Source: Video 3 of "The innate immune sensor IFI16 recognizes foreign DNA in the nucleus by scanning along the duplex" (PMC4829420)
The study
The authors use bulk biochemical assays and single-molecule fluorescence imaging with purified components, without cells, to study how the human innate immune sensor IFI16 behaves on double-stranded DNA, with and without nucleosomes.

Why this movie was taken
It belongs to the experiments on DNA carrying nucleosomes. Phage lambda DNA (48.5 kbp), loaded with on average two nucleosomes per molecule made from recombinant human histones, is tethered at one end to a coverslip and stretched by constant buffer flow from left to right. Full-length IFI16 labelled with Cy5 (1 nM) is red. Nucleosomes are tagged with an Atto488-labelled antibody against histone H4, shown blue; overlapping red and blue signals look magenta. The DNA itself has no visible label. One field of view, two colours merged. The printed clock runs from 0.0 to 26.1, probably seconds, though no unit is shown. No scale bar.

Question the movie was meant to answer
How do IFI16 molecules behave over time on flow-stretched DNA that carries nucleosomes, and where are they relative to the nucleosomes?

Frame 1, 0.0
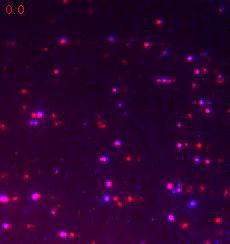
IFI16 is an innate immune sensor that must recognise foreign DNA while sharing the nucleus with the cell's own chromatin. Its two HIN domains grip the double-stranded DNA backbone with little regard for sequence, and its pyrin domain lets bound molecules assemble into filaments that signal. Earlier work showed that assembly needs long stretches of exposed duplex, which suggests that IFI16 molecules must find one another along the DNA, perhaps by sliding. Nucleosomes, which wrap about 147 bp each, could obstruct that search. Here each lambda DNA, unlabelled and held at its upstream end, offers long bare tracts interrupted by about two histone-H4-marked nucleosomes, so the movie can test whether IFI16 moves and whether nucleosomes confine it.

At clock zero IFI16 is already bound. Some Cy5 spots stand apart from H4 signal, probably on bare DNA, while many coincide with it or lie just beside it. Several line up along the flow direction, notably a short row of IFI16 and H4 signal in the upper right, as expected for proteins sharing one stretched molecule. Overlap at this resolution spans a kilobase or so of DNA and does not prove contact with a nucleosome; some spots may also be stuck to glass. Mobility cannot be judged from one frame.

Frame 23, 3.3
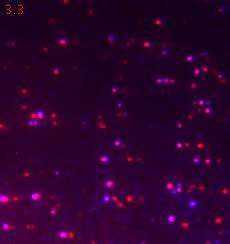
IFI16 stays on the DNA over this interval and makes no clear long-range movement. Nearly every Cy5 spot keeps its place in its row, and the H4-marked nucleosomes hold still, as wrapped octamers should. That persistence argues against rapid binding and release: each spot has probably been the same molecule or small cluster throughout, held by HIN-domain contacts.

What varies is local. Beside a nucleosome near the centre, a faint IFI16 signal parts slightly from the H4 spot, merges and parts again, while the short upper-right row resolves into separate spots without any member leaving it. Such excursions could be short slides along a confined tract, but thermal swinging of a singly tethered DNA would look similar, especially toward its free end. Confinement by nucleosomes is therefore possible but not yet shown, since IFI16 spots away from visible H4 signal are nearly as still; some may be surface-stuck or in larger, slower clusters.

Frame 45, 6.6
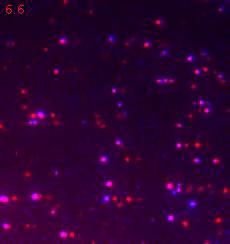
IFI16 now makes its first clear moves, all with the flow, and two of them lead to nucleosomes. Low on the upstream side, a faint Cy5 spot creeps about one and a half spot widths downstream and by about 6.0 almost touches an H4-marked spot that already carries IFI16. Right of centre, another appears near 3.6, pauses, then travels about two spot widths to reach a similar H4-marked spot by 6.6. Neither is seen beyond its nucleosome. Sliding with capture or a barrier there would look like this, although these spots are dim.

The most abrupt move is different. In the lower-right row, the spot downstream of a nucleosome jumps about one and a half spot widths between 4.5 and 4.6, widening its gap by roughly 60%, then drifts on toward a fainter IFI16 spot. The jumping spot carries H4 signal itself, and nucleosomes are not expected to slide that far at once. A snagged stretch of DNA that came free, carrying both proteins, is likelier than IFI16 sliding alone. The fainter spot barely shifts, so it may ride another DNA or be stuck to glass.

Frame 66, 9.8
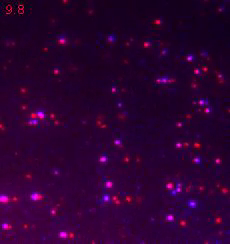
IFI16 now travels over longer distances, mostly with the flow. Right of centre, the faint spot that reached an H4-marked partner merges with it: the joint Cy5 signal settles about 30% brighter than before, and nothing emerges downstream. That fits capture beside the nucleosome, or a barrier to further sliding. In the lower right, downstream of an H4-marked pair, a faint IFI16 spot moves about two spot widths downstream and closes on the outermost IFI16 spot of that group.

Low on the upstream side, faint IFI16 signal lying nearly three spot widths from a bright nucleosome divides near 8.4. One part retreats upstream to the nucleosome's edge while the other moves away downstream. Opposite motion is hard to explain by one DNA stretching, so thermally driven sliding is plausible, though the two parts may ride different molecules. The bright IFI16 spot low in the field edges only a fraction of its width upstream.

In the lower-right row, the H4-carrying spot and its faint neighbour now form one compact spot. No IFI16 visibly crosses a nucleosome here.

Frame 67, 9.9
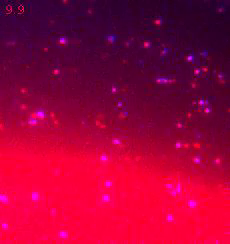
IFI16 has probably not changed its behaviour here: over one 0.1 step of the clock, the Cy5 channel floods across the lower half of the field with a smooth, saturated glow that also fills the bare glass between DNAs. Binding or filament growth would brighten spots along individual molecules, and 1 nM protein could not coat the whole area that fast. Stray or scattered light in the Cy5 channel is more likely, though its source cannot be identified.

The nucleosomes confirm this. H4 spots inside the glow keep their positions, so the DNAs have not been torn away or visibly recoiled. Above it, IFI16 also holds its place, including the row beside nucleosomes in the upper right.

IFI16 spots without H4 signal are mostly hidden low in the field, so their disappearance is not dissociation, and the upstream-creeping ones there cannot be followed in this frame.

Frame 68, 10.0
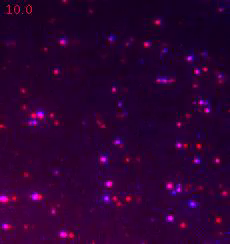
IFI16 was still on the DNA all along: one 0.1 step later the glow has almost gone, and discrete Cy5 spots are visible again throughout the lower field, many just downstream of H4-marked nucleosomes. A coat of bound protein would not be expected to vanish this fast while leaving individual spots in place, so this strengthens the case for transient stray light, with only a faint haze left low in the field. It was neither filament assembly nor mass release.

The nucleosomes hold their positions, so the DNAs remain tethered and extended. Near the lower centre, one IFI16 spot lies close to another beside a nucleosome but clearly off its line along the flow, so the two probably ride separate DNAs rather than pair. Elsewhere, shifts of IFI16 are no larger than frame-to-frame jitter. One step is too short to judge sliding, and no spot visibly crosses a nucleosome.

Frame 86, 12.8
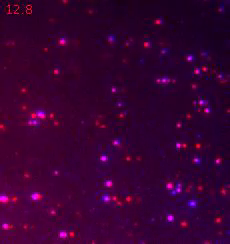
IFI16 near the centre now begins to travel toward an H4-marked nucleosome. From about 10.8, faint jittering Cy5 signal on the upstream side of a weak H4 spot becomes a compact, brighter spot, then moves downstream and halves its gap from that H4 spot, which stays put. A second IFI16 molecule joining the first could explain the brightening; dye blinking or steadier DNA is also possible. The direction follows flow, so drag may bias its sliding.

Low in the field near the centre, another IFI16 spot becomes distinct at 10.5 and travels about two spot widths downstream by 12.8, too slowly for protein carried freely in the buffer. It probably slides on a DNA there.

Most other IFI16 lingers. The bright spot low in the field only wavers, and the joined lower-right spot stays compact; because it carries H4 signal, this persistence need not reflect pyrin-mediated pairing. In the row above it, IFI16 and its nucleosome drift slightly upstream together, as a recoiling DNA would carry them. The Cy5 haze returning upstream also covers bare glass, so it is not binding.

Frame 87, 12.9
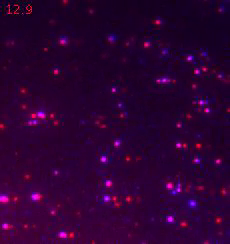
IFI16 did not visibly change its binding or position over this 0.1 step. The Cy5 haze that had been returning upstream fades abruptly, yet the IFI16 spots inside it remain, including those on either side of the H4-marked nucleosome in the upstream cluster at mid-height. If the haze had been protein coating DNA or glass, its loss should have thinned the spots too, so this again points to stray light rather than dissociation.

The nucleosomes also stay put, so the DNAs are still tethered and extended. The joined IFI16 spot in the lower-right row remains compact, and the remaining shifts are within frame-to-frame jitter. IFI16 holding its place beside nucleosomes is compatible with a barrier, but so is simple pausing: one step is too short to separate them, and IFI16 away from visible H4 signal is just as still.

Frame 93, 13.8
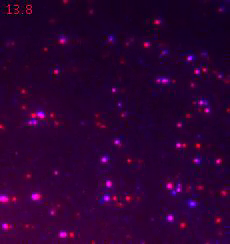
IFI16 near the centre closes further on its nucleosome: the compact Cy5 spot that had been approaching from upstream now largely overlaps the weak H4 signal, which has not moved. No IFI16 has yet visibly passed a nucleosome. Low in the field near the centre, the spot that had been travelling downstream moves a little farther, then vanishes between 13.2 and 13.4. IFI16 may have dissociated, as weak HIN-domain contacts would allow, but dye bleaching would look the same.

A different motion affects two IFI16 spots near the centre, downstream of another nucleosome. They swing sideways to the flow together, keeping roughly the same spacing, while that nucleosome moves much less. Sliding would carry protein along the duplex, so this is more likely the DNA swinging with both proteins attached. A singly tethered molecule should swing more toward its free end, which would fit if all three share one DNA.

Elsewhere nearly every IFI16 spot keeps its place, including the joined lower-right spot. Stillness alone cannot separate a nucleosome barrier from simple pausing.

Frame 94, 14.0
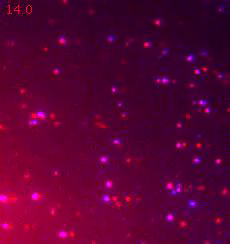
IFI16 shows no clear change in binding or position over this 0.2 step. The Cy5 haze returns, strongest toward the lower upstream edge and fading smoothly across bare glass, so it does not follow individual DNAs as new binding or filament growth would. Stray light remains a good explanation. A bright, out-of-focus Cy5 aggregate carried past by the flow is another possibility, but its source cannot be seen.

The bound molecules support this reading. Inside the haze, IFI16 just downstream of the H4-marked nucleosomes loses contrast but can still be made out, so it has not dissociated, and the nucleosomes hold still, as expected if the DNAs stay tethered and extended. Farther downstream, where the haze is weak, the joined IFI16 spot in the lower-right row keeps its place. Near the lower centre, the close IFI16 neighbours only jitter. No IFI16 crosses a nucleosome, but so brief a pause does not test whether nucleosomes act as barriers.

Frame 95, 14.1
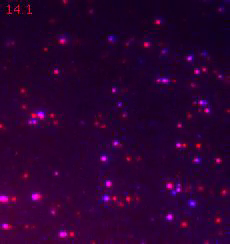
IFI16 has kept its hold on the DNA: when the Cy5 haze drops away within this 0.1 step, the spots it had veiled are still there, including those just downstream of the H4-marked nucleosomes along the lower upstream edge. This supports the earlier reading that the haze was not protein coating DNA or glass. A bright aggregate in the flow is not excluded, but no glow appears farther downstream, as its slow passage would predict.

Near the centre, IFI16 signal that looked like one short streak now resolves into two spots, so it was probably two proteins blurred by DNA motion rather than a filament. Near the lower centre, an IFI16 spot downstream of a nucleosome shifts slightly farther from it, but no more than earlier jitter. The nucleosomes hold still and no IFI16 passes one, so the barrier question is unchanged.

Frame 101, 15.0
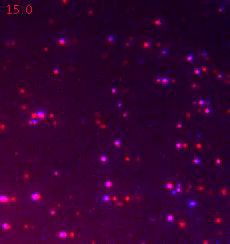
IFI16 near the centre now lies on or almost on its nucleosome. The Cy5 spot that came from upstream stays over the weak H4 signal through most of this 0.9 interval, inching downstream by less than a spot width and wavering back as it goes. IFI16 held up at a nucleosome's edge would slow like this. Its line runs about a quarter of a spot width to one side of the H4 spot, however, so a neighbouring DNA is possible, and overlap does not prove contact. Whether it will cross or turn back cannot yet be judged.

The bright IFI16 spot low in the field ends slightly upstream, yet it swings back and forth on the way, so this is not sustained travel against flow. The joined lower-right spot and the nucleosome upstream of it hold their places. The Cy5 haze rebuilds over bare glass near the lower upstream edge without altering the bound spots, so it is not new binding. The barrier question remains open.

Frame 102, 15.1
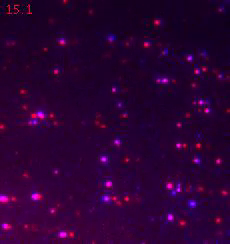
IFI16 shows no clear change in binding or position over this 0.1 step. The Cy5 haze near the lower upstream edge falls away over bare glass, while the IFI16 spots within it persist, including those touching the downstream side of H4-marked nucleosomes. HIN-bound protein is not expected to leave a wide area at once yet spare individual spots, so this again fits fluctuating background light rather than dissociation.

Near the centre, IFI16 signal overlapping a weak H4 spot spreads slightly along the flow. That could be a short slide, but one frame of DNA motion or a noisy, dim signal would look the same. The bright IFI16 spot low in the field and the joined lower-right spot stay within their usual jitter, and the nucleosomes hold still, as expected if the DNAs remain stretched. No IFI16 passes a nucleosome, so this pause does not test the barrier idea.

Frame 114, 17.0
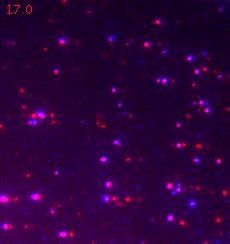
IFI16 near the centre now appears to pass a nucleosome. The Cy5 spot that came from upstream is level with the weak H4 signal near 15.4, lies beyond it by 15.7, and ends about one spot width downstream, while the H4 spot keeps its place. This is the first IFI16 seen on both sides of an H4 mark. If both share one DNA, the nucleosome delayed IFI16 at most: it moves faster after leaving than while overlapping. Hopping across, or partial unwrapping, could allow that. But the spot's line runs slightly to one side of the H4 signal, so it may be sliding on a neighbouring DNA and have met no obstacle. The travel follows flow, so drag probably biases it.

In the row above the lower-right one, a faint IFI16 spot appears by 15.3 on the upstream side of the nucleosome and stays there, probably newly bound.

H4 signal weakens across the field near 16.0, then recovers in place. Nucleosomes would not all unwrap and reform together, so uneven excitation or detection is likelier.

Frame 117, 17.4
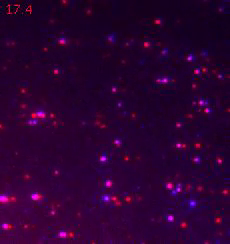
IFI16 near the centre keeps moving away from the H4 signal it had drawn level with. The Cy5 spot, already about one spot width downstream, steps farther between 17.1 and 17.2 and ends compact and well separated, while the H4 spot hardly moves. A quick step within slower progress fits sliding or hopping along bare duplex. The direction matches flow, so drag may contribute. If this DNA lies beside the one carrying the H4 mark rather than being the same, the spot has not tested the nucleosome at all.

In the lower-right part of the field, blurred IFI16 signal downstream of an H4-marked pair of spots resolves into two separate spots, neither of which has travelled. Their earlier blur was probably dim, fluctuating signal or DNA motion rather than pairing.

The bright IFI16 spot low in the field shifts partly sideways to the flow, which favours DNA swinging over sliding. No other IFI16 visibly passes a nucleosome.

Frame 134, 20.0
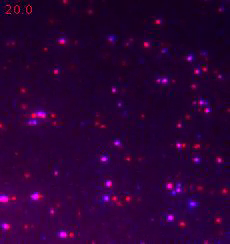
IFI16 near the centre keeps moving away from the H4 mark it appeared to pass. The spot travels farther downstream, already displaced by 17.8, pauses until about 18.9, and is farther still by 20.0, roughly doubling the gap while the H4 spot barely shifts. It remains one discrete spot, so this is probably IFI16 sliding or hopping along bare duplex. Every net advance since 17.0 follows the flow, so drag may bias the motion, and a separate, swinging DNA is still possible.

Downstream of another nucleosome just below, two IFI16 spots shift slightly downstream together, keeping their spacing, and the nucleosome moves less. A stretching DNA would carry its proteins this way, and it sets a scale that the central move clearly exceeds.

In the lower-right part of the field, one of the two recently resolved IFI16 spots fades; bleaching, release or motion blur could explain it. No other IFI16 visibly passes a nucleosome.

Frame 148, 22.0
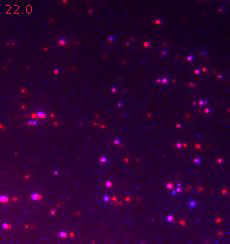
IFI16 near the centre is still travelling away from the H4 mark it appeared to pass, creeping downstream in small increments and widening the gap by about 40%, while the weak H4 signal stays put. The spot remains single throughout, which fits continued sliding or hopping along a bare tract with no visible H4 signal ahead of it. All its net progress follows flow, so drag probably biases the motion, and it may still ride a separate DNA.

Just below, the two IFI16 spots downstream of a nucleosome fall back slightly upstream together, keeping their spacing. This reverses their earlier shared shift, as expected if the DNA stretches and recoils beneath them, and such elastic motion is much smaller than the central spot's travel.

In the far lower-right corner, a faint IFI16 spot nearly doubles in brightness within one step at 20.1 and stays bright, so another IFI16 molecule has probably landed there, on DNA or glass. Above it, the IFI16 spot that had faded becomes distinct again near its old place, so motion blur or blinking now looks likelier than bleaching or release. No other IFI16 visibly passes a nucleosome.

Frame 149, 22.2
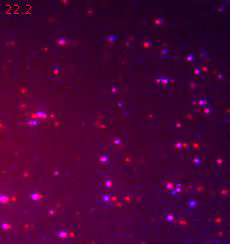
IFI16 keeps its hold on the DNA over this 0.2 step, while the Cy5 haze returns, this time strongest along the upstream edge at mid-height. It covers bare glass as smoothly as before, and the IFI16 spots flanking the H4-marked nucleosomes in the upstream cluster stay in place within it, so stray light remains likelier than new binding or filament growth.

The central IFI16 spot edges slightly farther downstream of its weak H4 signal, but the two IFI16 spots below it shift downstream by a similar amount, ahead of a nearly still nucleosome. DNA stretching could therefore account for this step, which adds no support for sliding.

In the lower-right part of the field, the IFI16 spot that had reappeared dims again. Repeated dimming near one place fits motion blur or dye blinking better than permanent bleaching, though release is possible. No IFI16 visibly passes a nucleosome.

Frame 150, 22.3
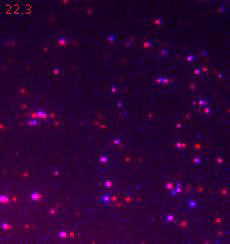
IFI16 shows no clear change in binding or position over this 0.1 step. The Cy5 haze along the upstream edge collapses across bare glass, while the IFI16 spots it had veiled remain, including those flanking the H4-marked nucleosomes in the upstream cluster. Loss over so wide an area with the spots spared again fits fluctuating stray light, not dissociation.

Near the centre, the IFI16 spot that had been travelling away from its weak H4 signal holds still, so its advance is not continuous at this time scale. In the lower-right part of the field, the IFI16 spot that had dimmed is distinct again near its old place. A return within one step makes blinking or motion blur likelier than release and rebinding.

In the row above it, the outermost IFI16 spot sits slightly farther downstream while its nucleosome hardly shifts, but one frame cannot separate a short slide from DNA motion. No IFI16 visibly passes a nucleosome, and one step is too short to test whether nucleosomes act as barriers.

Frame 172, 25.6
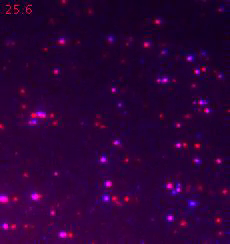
IFI16 near the centre resumes its travel away from the weak H4 signal, so its stillness at 22.3 was a pause. This single Cy5 spot shifts downstream by 23.0, hardly advances until about 24.0, then moves on through 25.6, widening its gap from the H4 signal by nearly half while that signal stays put. Just below, the IFI16 spots downstream of other nucleosomes end slightly upstream, as their DNAs probably recoil. A shared stretch therefore cannot explain the central advance, which favours sliding or hopping on bare duplex. All net progress still follows flow, so drag may bias it, and a separate moving DNA is not excluded.

At the lower upstream edge, a new IFI16 spot appears within one step at about 24.7, just downstream of an H4-marked nucleosome that already carried IFI16, and stays there. It did not arrive by a visible slide, so IFI16 probably bound there from solution; recovery of a dark dye is possible. To the right of centre, IFI16 almost touching an H4-marked spot only jitters. No other IFI16 visibly passes a nucleosome.

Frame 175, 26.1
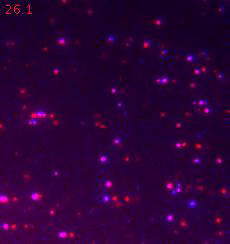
IFI16 ends the movie mostly lingering, but the central spot is still travelling: over this 0.5 interval it moves slightly farther downstream, close to its recent pace, while its weak H4 signal stays put. Near the centre, faint IFI16 signal parts slightly from another H4-marked spot at 25.8 and 26.0, then largely closes up. A short slide on flanking duplex is possible, but the H4 spot moves a little too, so DNA motion probably contributes.

Over the whole movie most IFI16 stays put, often beside nucleosomes, while a minority travels, nearly always with the flow. Two faint spots travelled to H4-marked spots and were not seen beyond them, as barriers or capture would produce. The clearest mover did the opposite: it came from upstream, slowly overlapped a weak H4 signal between about 13.6 and 15.4, and continued beyond. It ran slightly to one side of that signal, so it may have been on a neighbouring DNA. Nucleosomes therefore may stop IFI16, but this movie neither proves a barrier nor rules out passage. Staining the DNA would settle which spots share a molecule.

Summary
IFI16 holds double-stranded DNA through its HIN domains. In other work this grip is transient and lets the protein diffuse along the duplex, while pyrin-mediated assembly makes binding stable (PMC10085679). Here IFI16 is already bound at 0.0, and most spots stay near their places to 26.1, many beside or overlapping H4-marked nucleosomes, which mostly hold still. A minority travels, nearly always downstream. Two faint spots move to H4-marked spots by about 6.0 and 6.6 and are not seen beyond them. Near the centre, an IFI16 spot approaches a weak H4 signal from upstream from about 10.8, overlaps it until about 15.4, emerges on its far side and keeps moving, with pauses, to the end. This is probably sliding or hopping, biased by flow. In the lower-right row, a spot carrying both IFI16 and H4 jumps at about 4.5 and merges with a fainter neighbour, probably because a snagged DNA came free. A few IFI16 spots appear or vanish abruptly, as binding, release or dye changes would do. Field-wide Cy5 glows, as at 9.9, are probably stray light. No filament growth is visible.

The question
The movie answers it partly. Most IFI16 lingers, often beside or overlapping nucleosomes, and some travels several spot widths. The arrivals at H4-marked spots (3.3, 6.6 and 9.8) are compatible with nucleosomes stopping or capturing sliding IFI16. The central spot (10.0, 12.8, 15.0, 17.0 and 26.1) appears to pass an H4 mark, but its line runs about a quarter of a spot width to one side, so it may be on a neighbouring DNA. The movie therefore does not demonstrate a barrier or rule out passage. Unlabelled DNA leaves it uncertain which spots share a molecule; antibody labelling may miss nucleosomes. In the paper's bare-DNA movies, IFI16 moves both ways without flow and mostly downstream with it, so the direction here probably reflects drag.

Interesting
1. The central IFI16 spot moves slowly while approaching and overlapping the weak H4 signal, then about twice as fast or more just beyond it. A nucleosome may delay IFI16 without stopping it, or the two may lie on different DNAs. I am moderately sure it slides, and unsure that it crosses. Staining the DNA, stretching it by both ends and placing nucleosomes at known sites would test it.

2. Right of centre, a faint IFI16 spot reaches an H4-marked spot that already holds IFI16, and the joint Cy5 signal stays brighter by about 30%. It could be stopped by the nucleosome or captured by the IFI16 there. Confidence that it stays is moderate, and the cause is open. Nucleosomes without IFI16, bleaching-step counts and a pyrin-deleted protein would separate these.

3. The lower-right spot that jumps carries H4 signal, so nucleosome and IFI16 probably move together as a snagged DNA is freed. Its later stillness beside a faint neighbour need not mean IFI16 pairing. Confidence is moderate, because the neighbour barely shifts. DNA staining and two-colour IFI16 would test it.

